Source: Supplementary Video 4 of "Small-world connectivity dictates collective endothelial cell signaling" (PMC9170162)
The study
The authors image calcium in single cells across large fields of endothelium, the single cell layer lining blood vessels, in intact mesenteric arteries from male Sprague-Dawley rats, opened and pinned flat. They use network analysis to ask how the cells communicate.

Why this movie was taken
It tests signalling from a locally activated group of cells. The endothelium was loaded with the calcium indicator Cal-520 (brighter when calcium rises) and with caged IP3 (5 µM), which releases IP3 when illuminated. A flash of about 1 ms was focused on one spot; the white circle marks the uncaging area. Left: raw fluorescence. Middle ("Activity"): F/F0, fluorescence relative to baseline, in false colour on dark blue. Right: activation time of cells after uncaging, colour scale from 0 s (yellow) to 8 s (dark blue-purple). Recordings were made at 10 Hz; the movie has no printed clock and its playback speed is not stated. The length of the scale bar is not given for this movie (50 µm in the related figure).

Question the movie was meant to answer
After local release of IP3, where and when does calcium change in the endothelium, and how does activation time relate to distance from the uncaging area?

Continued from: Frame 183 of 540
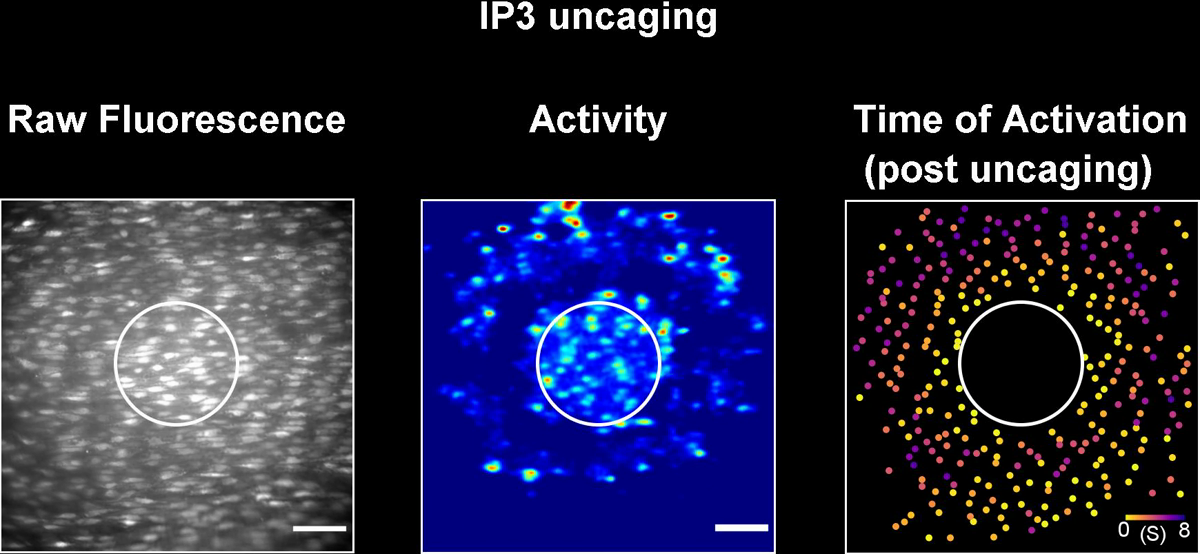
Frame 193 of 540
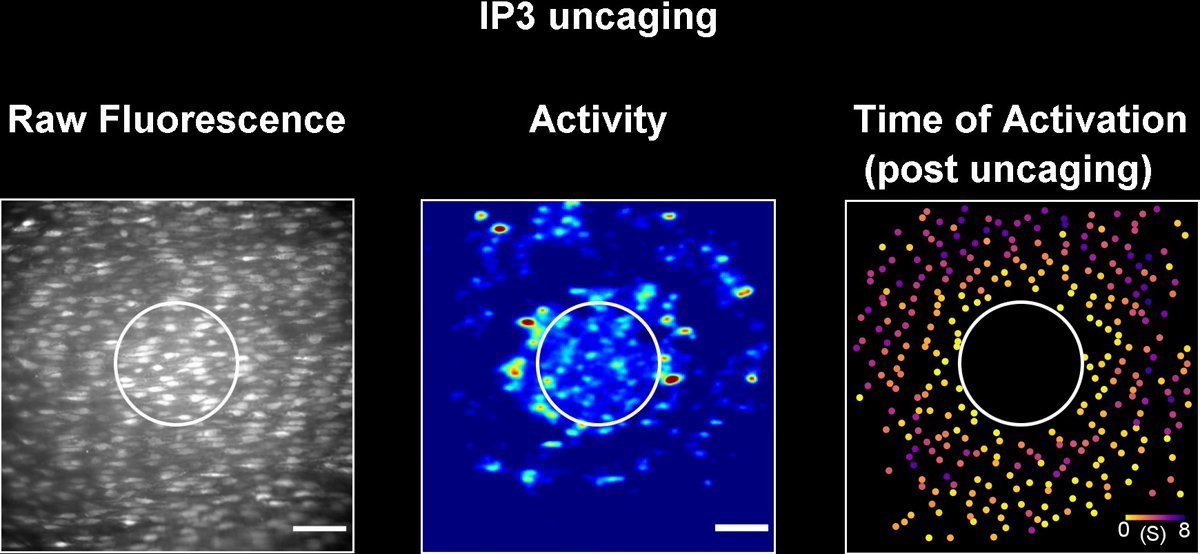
The second calcium release has become a patchy activity of the border cells, while the directly stimulated cells go on declining without rising again. Between a quarter and a third of the area within about half a radius of the rim is gaining calcium in the raw signal, none of it inside the circle. The fringe thickens to about one to two cells, and single cells on opposite sides climb to the top of the Activity range within a few frames, some with weaker neighbours following. Their raw Cal-520 gains are only about a fifth to a third of their first response, so the display exaggerates them. This looks like the centre-to-surround order of the first response, but the centre itself only slowed its fall. Relay between cells fits, and so do intrinsic calcium oscillations in cells given different doses.

In the outer band most cells keep losing calcium, yet a bright upper cell strengthens and an adjacent one switches on. A distant lateral cell also starts to fire abruptly, without active cells linking it to the fringe; it had shown only faint haze after the flash, so this is a late first response. The activation map hardly changes, since most of these rises are repeats.

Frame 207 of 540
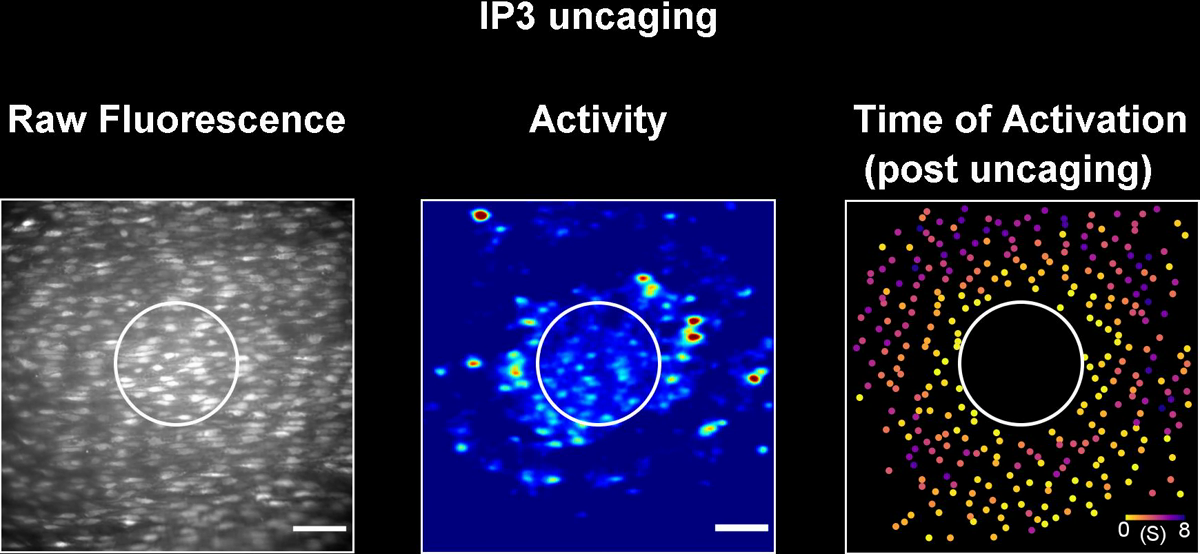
The second release is moving outward sparsely: its front passes from the border cells to single cells one to several rows farther out. Activity inside the circle sinks to weak peaks as the directly stimulated cells keep losing calcium, though they still hold nearly 60% of their first rise. Two strongly active rim cells on opposite sides stop gaining and begin to decline. Beyond them, one lateral cell climbs to high Activity within a few frames and its immediate neighbour follows, while a nearby cluster gains a new peak on its outer side. These stepwise rises, about 30% of those cells' first response, fit regenerative release in each cell once a signal from its neighbour arrives.

Other cells fire without active links to the fringe, including one on each lateral side, so intrinsic repeat oscillations remain plausible. In the fading upper band, one cell stays high as its neighbour falls, so activity there is not spreading. The activation map is essentially unchanged, as expected if it logs only first activations.

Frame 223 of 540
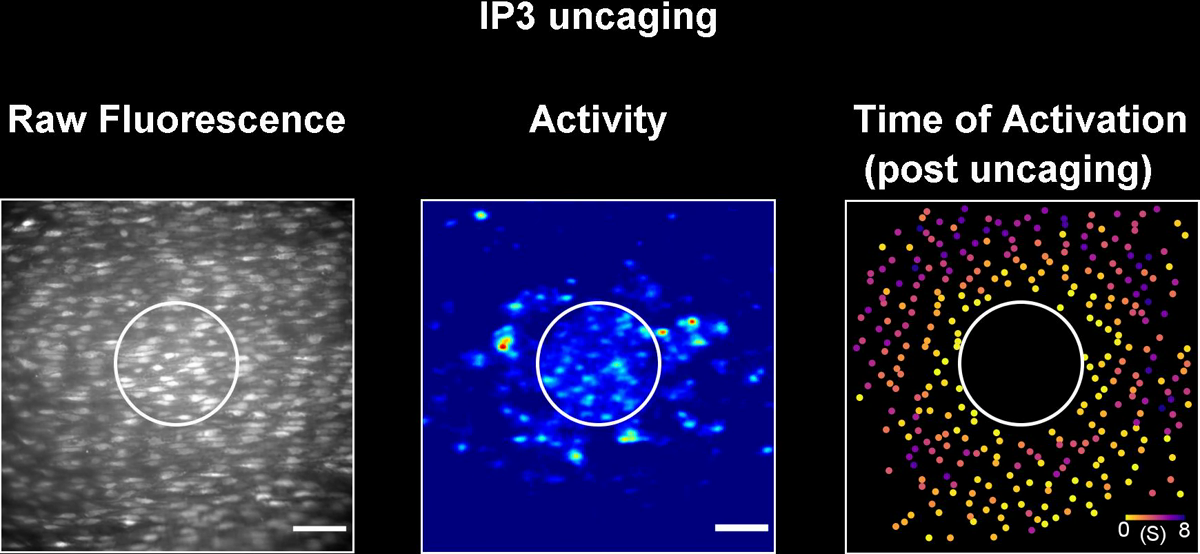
The directly stimulated cells continue a steady loss of calcium, now down to about half of their first rise. Activity in the circle sinks and then climbs slightly, mostly where peaks were already denser, but raw Cal-520 falls at an almost constant rate throughout. Any renewed release there is too small to count as a third rise; removal simply goes on, presumably by store pumps and extrusion, with little drive left to reopen IP3 receptors.

The surrounding cells keep their own timing. Most of the fringe on one side of the border fades, while one rim cell and one lateral cell a few rows out fire within a few frames. The rim cell is the one that fired sharply during the first border releases, so single cells are repeating on their own cycle. An immediate neighbour of the lateral cell strengthens as that cell starts to dim. Below the circle, two separate sites brighten more slowly. Neighbour-to-neighbour timing still fits relay, but the scattered sites also fit cells oscillating independently. Earlier strong peaks farther out decay without recruiting new neighbours, and the activation map is unchanged.

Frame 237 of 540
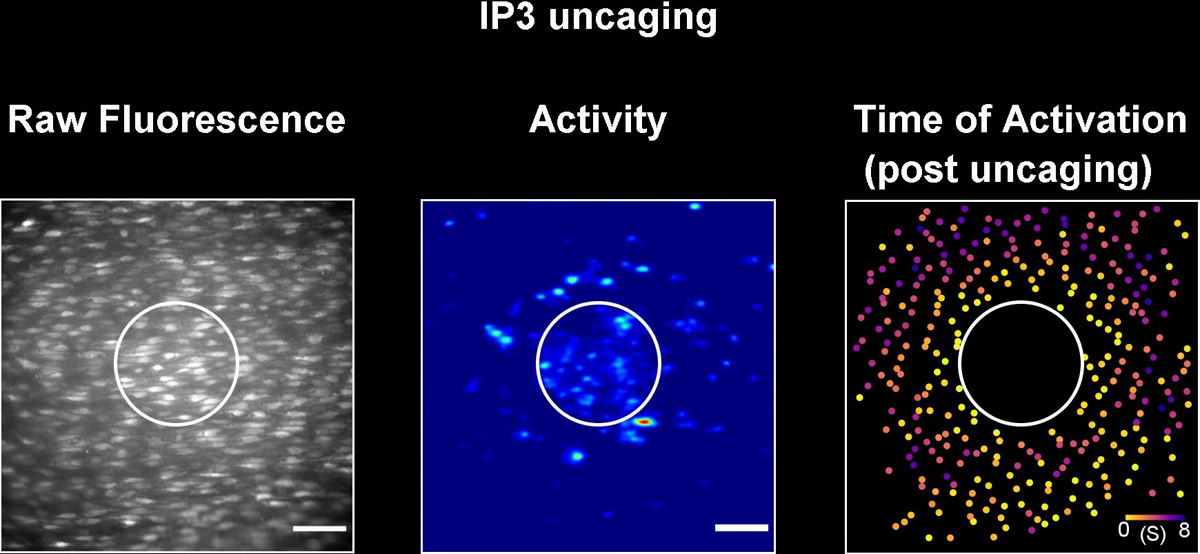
The directly stimulated cells take no visible part in new release: their Activity falls through most of the circle, with peaks persisting near one part of the border, and raw Cal-520 continues its steady decline to just under half of the first rise. Calcium in them is therefore being removed slowly, without pulses of its own.

One cell on the lower border goes from low Activity to the top of the range within about five frames, then begins to decline. Its elongated signal follows the cells' long axis, and no neighbour follows it; the cluster beside it, active earlier, keeps fading. Its raw gain is only about a fifth of its first response, so this is a partial release, perhaps limited by incompletely refilled stores. Its order after the cluster could reflect relay, but the lack of onward spread shows that such a release need not recruit adjacent cells, which may be refractory or receive too weak a signal.

Above the circle, several separate cells strengthen in a loose arc while both lateral clusters fade. A distant upper cell also brightens without an active link, favouring independent oscillation or spontaneous activity there. The activation map is unchanged.

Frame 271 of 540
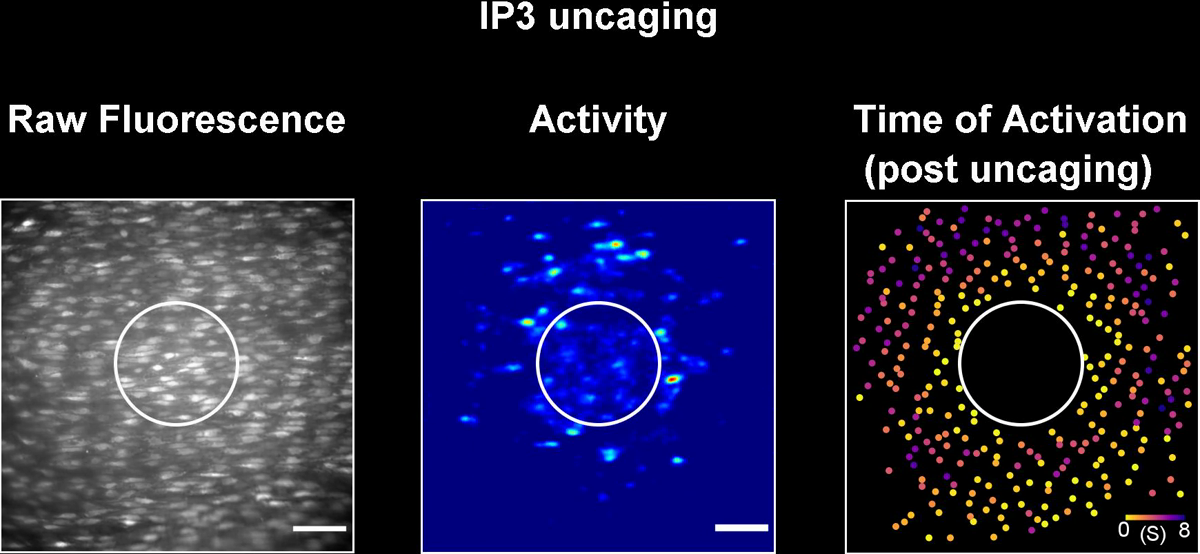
Calcium release is now carried by individual cells outside the circle, several of them repeating. In the directly stimulated cells Activity dips to its lowest in mid-interval and then lifts slightly; raw Cal-520 does not rise but its fall slows to about half the earlier rate, leaving roughly 40% of the first rise. A little renewed release, or simply slower removal as calcium drops, would explain that.

Several border cells rise before this change in the centre. One lateral rim cell climbs to the top of the Activity range and only later begins to decline; it had fired in the same way some 65 frames earlier, and this release is about a quarter of its first response. Rim cells on other sides also strengthen early. This fits cells oscillating on their own cycle, not waves driven from the centre. In endothelium such cycles generally come from receptor inactivation and recovery with store refilling.

Farther up, one cell fires strongly within about six frames, and neighbours beside it strengthen as it fades. One lateral pair activates in outward order, while another short series of cells above the circle runs inward. Such brief sequences fit relay over one to three cells with no fixed direction. The activation map is unchanged.

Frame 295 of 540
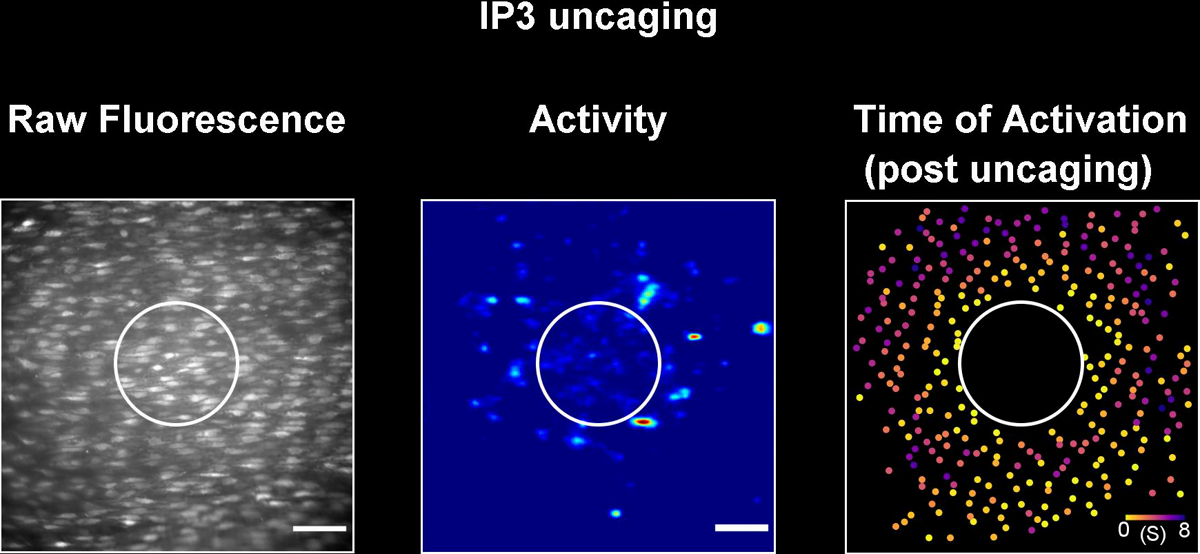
The endothelium's calcium activity is thinning into asynchronous single-cell cycles. In the directly stimulated cells, Activity holds briefly and then falls near its floor while raw Cal-520 resumes a slightly faster decline, leaving about a third of the first rise: removal continues and new release there is minimal.

Outside, single cells still release. One cell on the lower border goes to the top of the Activity range within about eight frames, and a small lateral cell does so nearly as fast. Both are cells that had already fired in earlier cycles, and they now gain only about a quarter to a third of their first response. Neither visibly drives a wave, and both fire while the centre is falling, so they probably cycle on their own. A far lateral cell rises later with no active cells in between, which could be spontaneous.

Local coupling still looks possible: a cell beside the declining lateral rim cell strengthens. Above the circle, a cluster brightens as cells farther out fade, then extends toward the border. That inward order also speaks against repeats as waves from the centre. On the opposite flank, two outer cells peak early and recover. The activation map is unchanged.

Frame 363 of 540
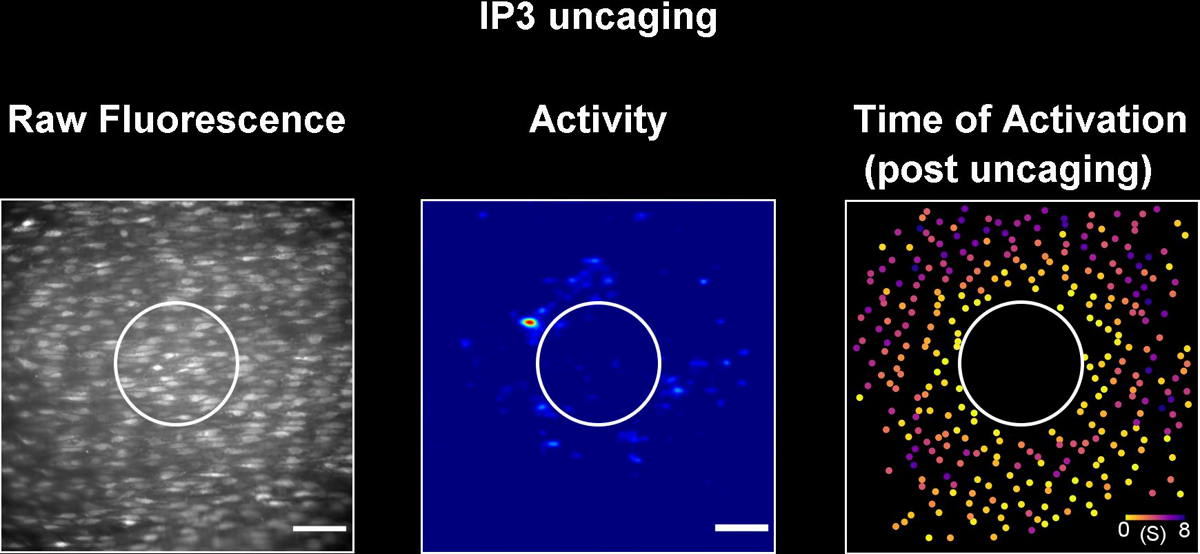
The endothelium's repeat calcium releases are becoming sparse, and the directly stimulated cells have lost about three quarters of their first rise. Their decline almost stops midway, with a barely visible lift in Activity; a minority of cells in the outer part of the circle show small genuine rises in raw Cal-520, the first seen there since the flash. The effect is weak and brief, and the decline then resumes.

Outside, releases turn over. On one flank, cells a few rows out brighten first, then activity reaches the border, where one cell hits the top of the Activity range, and next runs along the rim as the outer cells dim. This is the rim cell that led the earliest border releases, and it now gains under a fifth of its first response. On the opposite side an outer cell peaks before a border cell closer to the circle, which is the one strong cell left at the end and also a repeat responder. This repeated inward order fits local relay, or cells cycling with staggered phases, but not waves driven from the centre. A far lateral cell fires and decays without a visible spreading front, so independent oscillation remains plausible. The cells active at the start have recovered toward the level around them, and the activation map is unchanged.

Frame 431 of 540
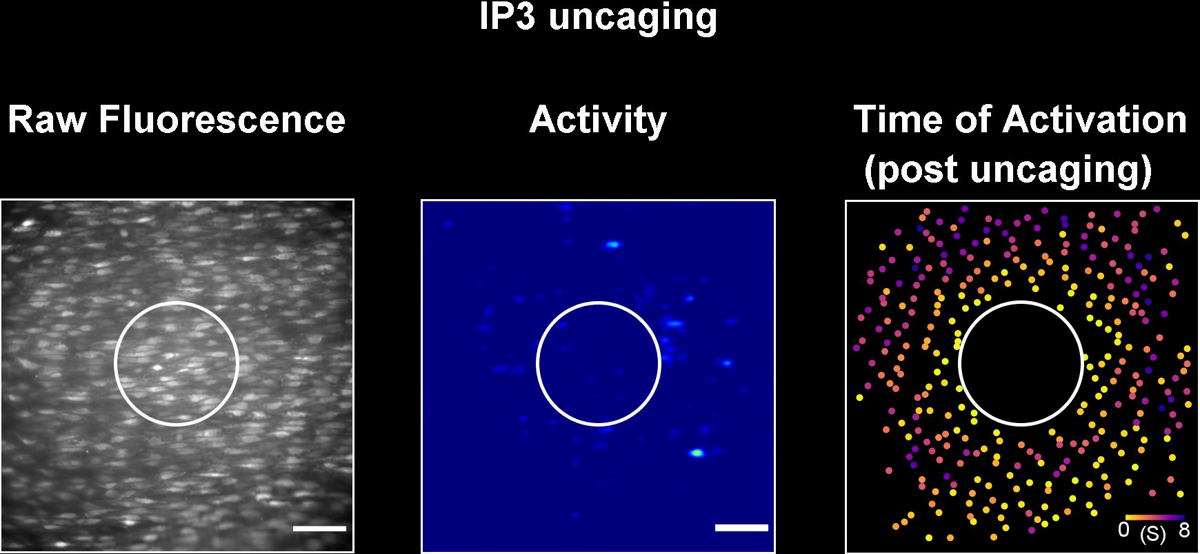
The endothelium's activity is now carried by small groups of cells outside the circle, while the directly stimulated cells show almost no new release. Their faint Activity flecks come and go close to the noise, and raw Cal-520 there levels off at about 17% above rest instead of returning fully. That residue could be slightly raised calcium, or light and dye changes; the movie cannot tell.

Border cells can still release: one elongated cell on the lower rim and another nearby peak early, then fade within about twelve frames. On one flank, a cell a few rows out reaches the top of the Activity range first; rim cells follow as it declines, and the cluster then fades without visibly reactivating the centre. That leading cell has now fired several times, roughly 90 to 100 frames apart, each time with a smaller rise. This fits an oscillating cell passing its signal over a short range, or staggered oscillators.

A distant cell on the same side fires and decays without recruiting neighbours; it had shown only faint haze after the flash, so this is its first clear response. Another near it peaks at the end, probably too late for direct relay, which favours independent cycling or spontaneous release. The activation map is unchanged.

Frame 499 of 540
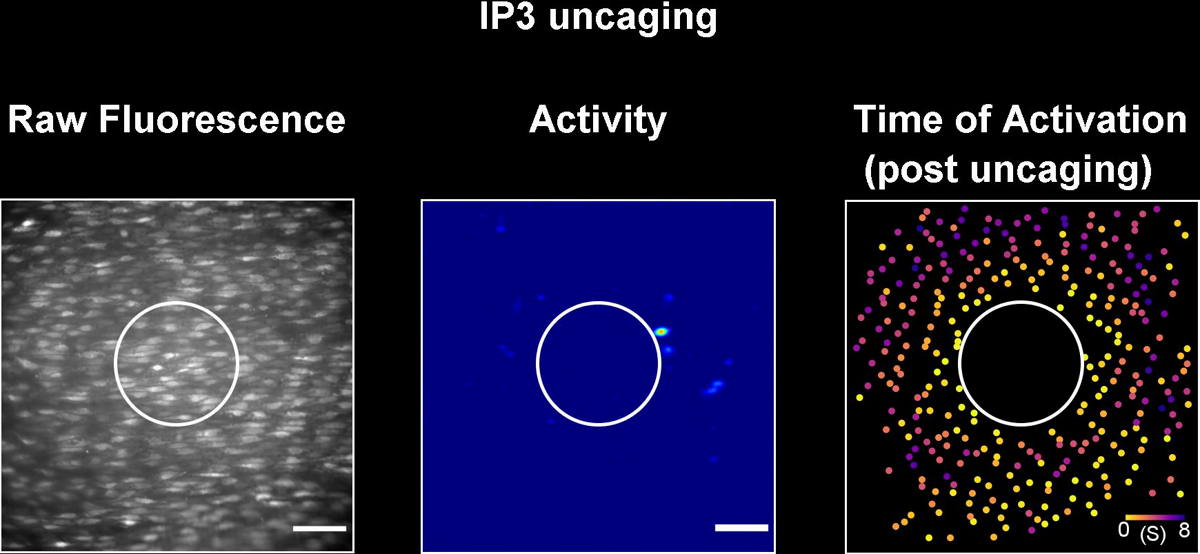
The endothelium has settled into sparse single-cell calcium releases, with a near-quiet spell in the middle of the interval. Two border cells near the lower flank are active first, then a distant cell below the circle peaks and decays over roughly twenty frames without visibly recruiting a neighbour; it had barely responded to the flash. Activity falls almost flat across the sheet before release resumes. The directly stimulated cells show only faint flecks, and their raw Cal-520 stays steady a little above rest, so they are not driving these events.

After the lull, a lone cell on one flank and a pair of adjoining signals on the other fire at about the same time. The lone cell is back at the floor within about a dozen frames. In the pair, the inner signal leads and the outer becomes relatively stronger as both fade, a possible one-cell relay. A border cell then climbs close to the top of the Activity range with a weaker neighbour, but no active cells link it to the pair.

Most of these releases are only mid-range, so stores or the IP3 available are probably limiting. Comparable events were absent from Activity before the flash, which suggests a lasting after-effect of stimulation, perhaps with new IP3 made in the cells, more than ordinary resting activity. The activation map is unchanged.

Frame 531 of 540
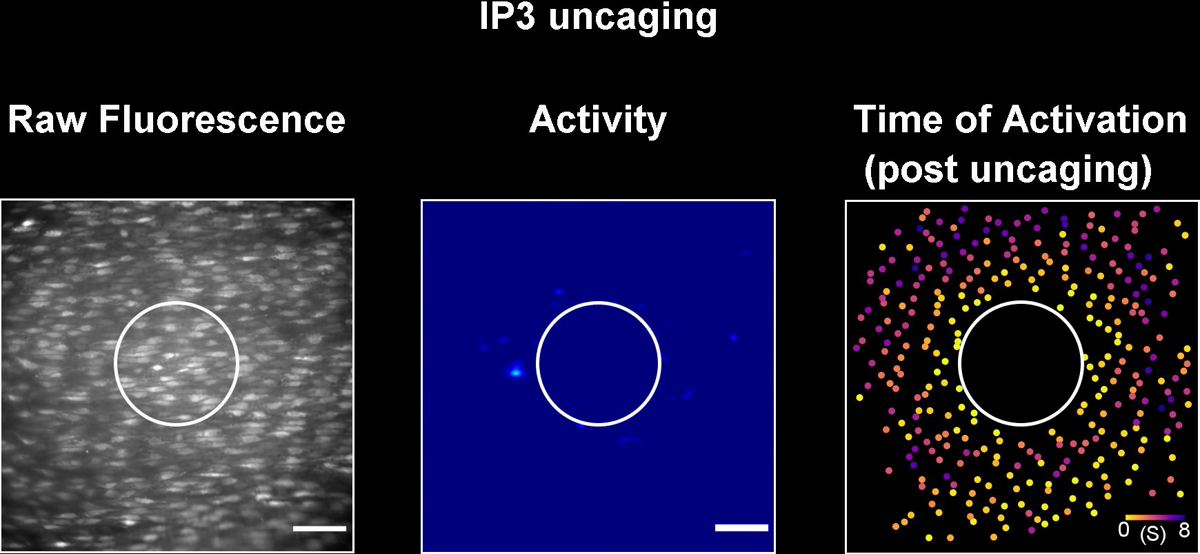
The endothelium ends the movie in sparse, staggered calcium releases outside the circle, while the directly stimulated cells show no new release and sit about 17% above their resting Cal-520 signal. The strong border cell peaks, then its Activity drops sharply within about six frames; a small signal just outside it strengthens weakly as it fades. This rim cell has now released repeatedly since the flash, here gaining only about 15% of its first response. On the opposite flank, a cell a few rows out rises and declines first, and a cell nearer the circle peaks about 15 frames later. That inward order recurs, but the long delay and lack of a continuous front fit staggered oscillators at least as well as relay between cells. Below the circle, an elongated signal extends along the cells' long axis as it fades, either within one cell or into its neighbour.

Apart from the border cell, these releases reach only mid-range Activity; partly refilled stores or little IP3 could explain this. The unchanged activation map still reflects the first response, whose delay increased with distance clearly on some sides of the circle and not at all on the side with many early distant marks.

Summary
Arterial endothelial cells release stored calcium when IP3 opens receptors on their endoplasmic reticulum; pumps then remove it. The sheet was quiet until raw Cal-520 in the circle began to rise near frame 120. It peaked near frame 141, about 75% above rest. Surrounding cells followed in order: the rim peaked near frame 145, cells about half a radius farther out near 151–154, and the outermost near 170–180. The hollow band seen in Activity by frame 151 is the front of newly rising calcium, not a ring around recovered cells. Activity follows recent gains more than level, and the directly stimulated cells then still held about 85% of their rise.

Those cells fell slowly, to about half by frame 223 and a quarter by 363, then levelled about 17% above rest. Their decline slowed several times, but apart from small rises in a few cells near frame 345 they did not rise again. Cells outside did: many border cells released again near frames 185–210, and single cells repeated until the end, each time at a fraction of their first response.

Playback speed is not stated. At one frame per 0.1 s recording frame, onset is at about 12 s; the activation map's colours advance nearer 0.13 s per frame.

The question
Largely answered. Calcium rose first in the uncaging area (from frame 120; Activity from 125), then in adjoining cells (127–143), then in outer cells (143–183). Between frames 127 and 137 the active edge moved about 0.7 circle radii, roughly 30–40 µm/s if the bar is 50 µm.

Across 311 marked cells, delay rose with distance only loosely (rank correlation 0.34): clearly above and on one side (about 0.6), weakly on the other side, and not below (−0.13). Of 112 cells marked by frame 137, 50 lie more than one radius beyond the rim, mostly below. Only two of these show Activity then, and about 8% a local Cal-520 rise, against 98% and 90% of near early cells. They may be long-range short-cuts too weak to resolve, but haze from the bright centre could explain them. The map omits cells inside the circle.

The movie cannot identify the messenger. In the same kind of artery, blocking phospholipase C or Gq/11 reduced such spread and a gap-junction blocker did not (PMC12243451), so regenerated IP3 is the likelier relay. Graded stray uncaging is not excluded here.

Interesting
First, some cells outside the circle oscillated, while the directly stimulated cells mostly did not. One lateral rim cell fired near frames 196 and 263, another cell near 201, 292 and 391, with shrinking rises. I am fairly sure of the repeats. IP3 from the flash should be gone within seconds (PMC12243451), so new IP3 production may sustain them. Phospholipase C block after the first wave, calcium-free solution and store-pump inhibition would test this.

Second, late releases appear to be an after-effect of the flash. Outside the circle, Activity shows no comparable event in 110 frames before it and 17 in the last 110. Some distant cells gave their first clear response late (near frames 200, 385 and 450). I am moderately confident, since the baseline is short. Longer baselines and flashes without caged IP3 would help.

Third, some late outer cells went abruptly to high calcium while earlier responders were falling (frames 155–207), suggesting threshold, regenerative release rather than passive spread. I am moderately confident. Graded uncaging in single cells, with IP3 receptor block, would test it.

